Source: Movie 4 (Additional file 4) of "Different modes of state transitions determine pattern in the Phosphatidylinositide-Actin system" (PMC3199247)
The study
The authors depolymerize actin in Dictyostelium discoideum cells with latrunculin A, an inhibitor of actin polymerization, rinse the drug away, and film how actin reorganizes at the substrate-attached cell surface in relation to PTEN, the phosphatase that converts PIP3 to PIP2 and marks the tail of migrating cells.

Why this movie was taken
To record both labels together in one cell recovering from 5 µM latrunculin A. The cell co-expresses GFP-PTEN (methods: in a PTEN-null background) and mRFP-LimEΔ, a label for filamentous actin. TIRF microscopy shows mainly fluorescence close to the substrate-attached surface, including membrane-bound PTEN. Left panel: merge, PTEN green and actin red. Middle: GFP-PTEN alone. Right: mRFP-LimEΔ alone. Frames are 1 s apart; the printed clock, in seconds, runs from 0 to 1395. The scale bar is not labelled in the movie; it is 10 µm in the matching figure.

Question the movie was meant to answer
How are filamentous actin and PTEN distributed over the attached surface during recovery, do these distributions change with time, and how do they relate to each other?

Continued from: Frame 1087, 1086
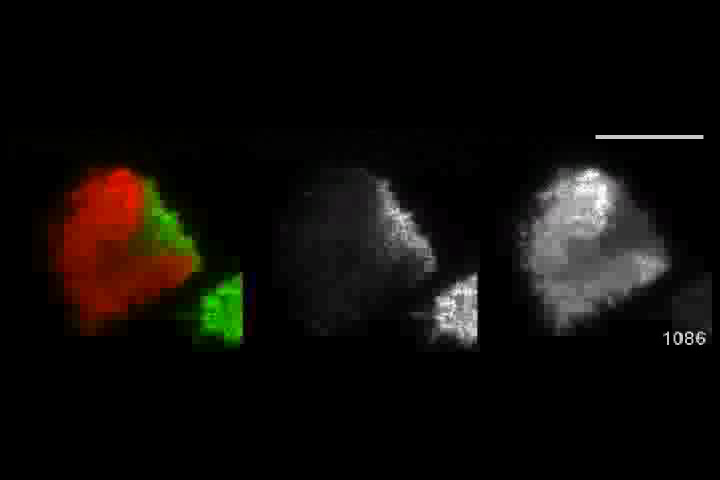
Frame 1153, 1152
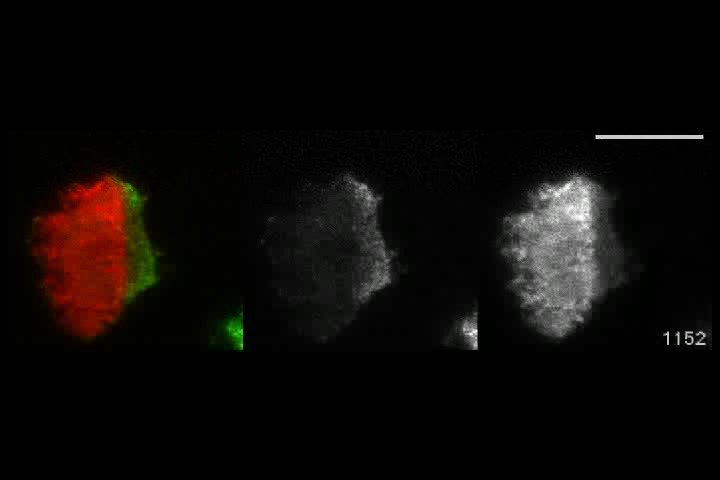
PTEN's fourth advance peaks early and then fails. By clock 1098 the arm tip where PTEN overlapped dense actin has lost its LimEΔ, and by 1107 PTEN covers that whole corner. That overlap was therefore a brief stage of takeover. PTEN does not take the cell centre, because actin refills the LimEΔ-poor area there over the same seconds.

From about 1119 the reversal begins. A bright actin band builds along one side of the PTEN wedge, and after 1131 actin fills the wedge's apex, moving about 2 µm and straightening the boundary. PTEN is squeezed into a strip 2-3 µm wide and dims within it, so its bound density falls as well as its area. The neighbour's PTEN stays bright while leaving the field, which argues against bleaching.

The PTEN-covered corner withdraws 3-4 µm, fastest after 1131, while the opposite actin-rich edge advances about 2 µm, a transient tail and front. Renewed PIP3 probably drives the reversal, but the switch is incomplete.

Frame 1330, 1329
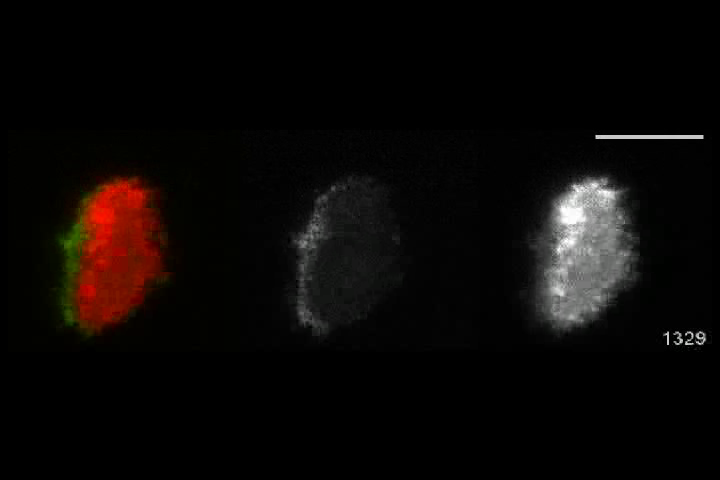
The cell completes its fifth switch to the PTEN-poor state, then starts another PTEN return with its polarity flipped. By clock 1182 a bright actin band has moved into the old PTEN strip, leaving PTEN on a small corner and a thin rim. By 1212 the corner has withdrawn and only border traces remain. The cell barely respreads this time, and its centre loses LimEΔ only modestly, so marked spreading is not an obligatory part of the switch.

After about a minute, PTEN reappears by 1269 on the opposite flank, which had been the actin-rich leading edge. Actin patches were already there at 1212-1239, before clear PTEN. By 1299 PTEN forms a rim roughly 10 µm long, with dense actin just inside. This flank retracts 2-3 µm, while the former tail side advances about 1 µm.

From 1299 to 1329 the rim stays 1-1.5 µm deep while actin thickens beside it and partly refills the centre, possibly blocking PTEN. Bound PTEN is only about half as dense as in the previous return. Bleaching explains little of this, because diffuse PTEN over the PTEN-poor membrane has fallen only by about a tenth since the first such state, so this advance is probably weak.

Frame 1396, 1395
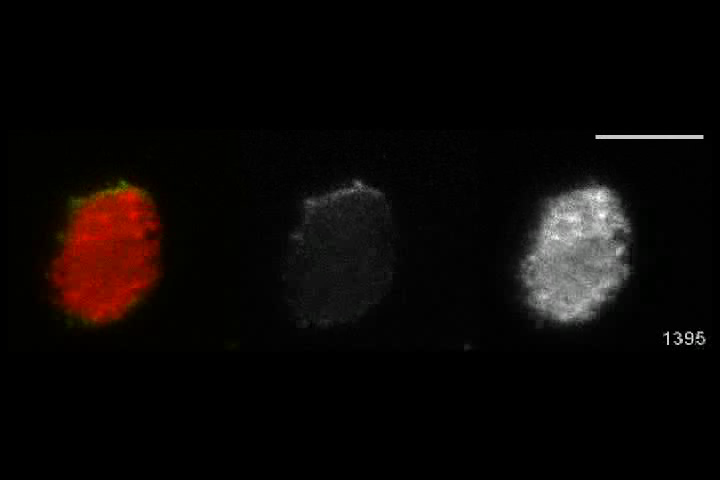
PTEN's latest return fails without ever leaving the border, and the cell goes through its sixth switch to the PTEN-poor state. By clock 1350 the PTEN rim has broken in the middle of the flank, where actin has reached the edge. By 1362 dense actin fills most of the rim, leaving PTEN as a thin upper line and a lower corner, and that corner has faded by 1395.

Actin then pushes this flank outward: its lower part passes the former PTEN edge by about 1 µm while the lower end draws in, so the cell rounds up more than it spreads. The bright patches even out and the centre dims slightly, without PTEN. Polymerization probably shifts from the boundary to the cell edge again.

This takeover comes under three minutes after that near 1212, so the five-minute cycle I suggested is too regular; a shallow, aborted PTEN advance may reset sooner. At the end of the movie, PTEN persists as a thin line along one end, beside dense actin, either a remnant or the next start.

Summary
The attached membrane of this recovering Dictyostelium cell switches repeatedly between two states: PTEN-rich with little dense actin, and PTEN-poor with abundant filamentous actin. At clock 0 both coexist as adjoining territories, and PTEN soon covers 55-60% of the attached area. Actin then advances as a wave, initially at 2-2.5 µm per minute, and removes nearly all bound PTEN by 117. Further takeovers finish near 363, 678, 970-990, 1212 and 1362-1395, some leaving PTEN traces at the border.

In the PTEN-poor state, actin often forms a broad ring around a LimEΔ-poor centre, and the cell usually spreads, by one third to one half or more. PTEN returns from the border near 231, before 567 (during a recording gap), near 828, from 1035-1047 and by 1269. The largest of these returns covers nearly half the membrane at 606-615; the last never leaves the border. PTEN-covered edges often retract, giving transient tails that can later become advancing edges.

An excitable PIP3 circuit could explain this. In other work PIP3 suppresses PTEN binding, giving two exclusive membrane states [PMC6203803], and actin waves form at the border of PIP3-rich membrane [PMC2851664]. PIP3 is unlabelled here.

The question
The movie answers clearly for distribution and dynamics, and only partly for the relationship. Dense actin and PTEN occupy largely complementary areas (0, 606, 1086), and both patterns change over tens of seconds: actin replaces PTEN at 45-117 and 624-678, PTEN replaces dense actin at 231-321 and 567-624. Exclusion is not absolute, because they overlap at changing borders (819, 1086). Nor are they simple opposites: the actin-poor centre lacks strong PTEN at 498, 714 and 1062. Locally, PTEN has typically lost half its signal some 8-15 s before LimEΔ reaches half its rise, whereas in most returns LimEΔ falls by half a few seconds before PTEN rises by half. The changes overlap, so order of onset is less certain.

Causality stays unresolved, but other movies of the study separate the two partners. A PTEN-null cell still gains, loses and regains actin-rich territory, and in a cell in 2 µM latrunculin PTEN repeatedly covers and leaves the membrane with little difference in LimEΔ between PTEN-rich and PTEN-poor areas. Neither seems strictly needed for the other to switch, which favours a shared upstream signal. This is one cell with gaps after 498 and 1062; LimEΔ is brighter overall after the first gap, possibly from a recording change. The drug's role cannot be judged without an untreated control.

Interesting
1. PTEN's clear returns start at the border, never in an isolated actin-poor centre. Residual PIP3 may keep the centre refractory, or PTEN may spread in from the free cell surface, which is PTEN-covered in a reconstruction from the same study. The observation is fairly secure, the cause speculative. Image a PIP3 sensor with both labels, including the upper surface, and inhibit PI3-kinase acutely while the ring is present: if PIP3 is the barrier, PTEN should bind the centre directly.

2. Attached area changes with membrane state: the cell spreads after most actin takeovers and often retracts where PTEN sits. Actin pushing and PTEN-side contraction may alternate. I am moderately sure of the link, but respreading was slight near 1212. Measure area against PTEN coverage in many cells, and repeat with labelled myosin II and in myosin II-null cells.

3. Cycle timing varies: the first four takeovers are roughly four to five minutes apart, but the last comes under three minutes after the previous one, following a shallow PTEN advance. Refractory time may depend on how far PTEN spread. Confidence is low, from one cell. Correlate spread with the next interval across cells, or recruit PTEN optogenetically over different areas.

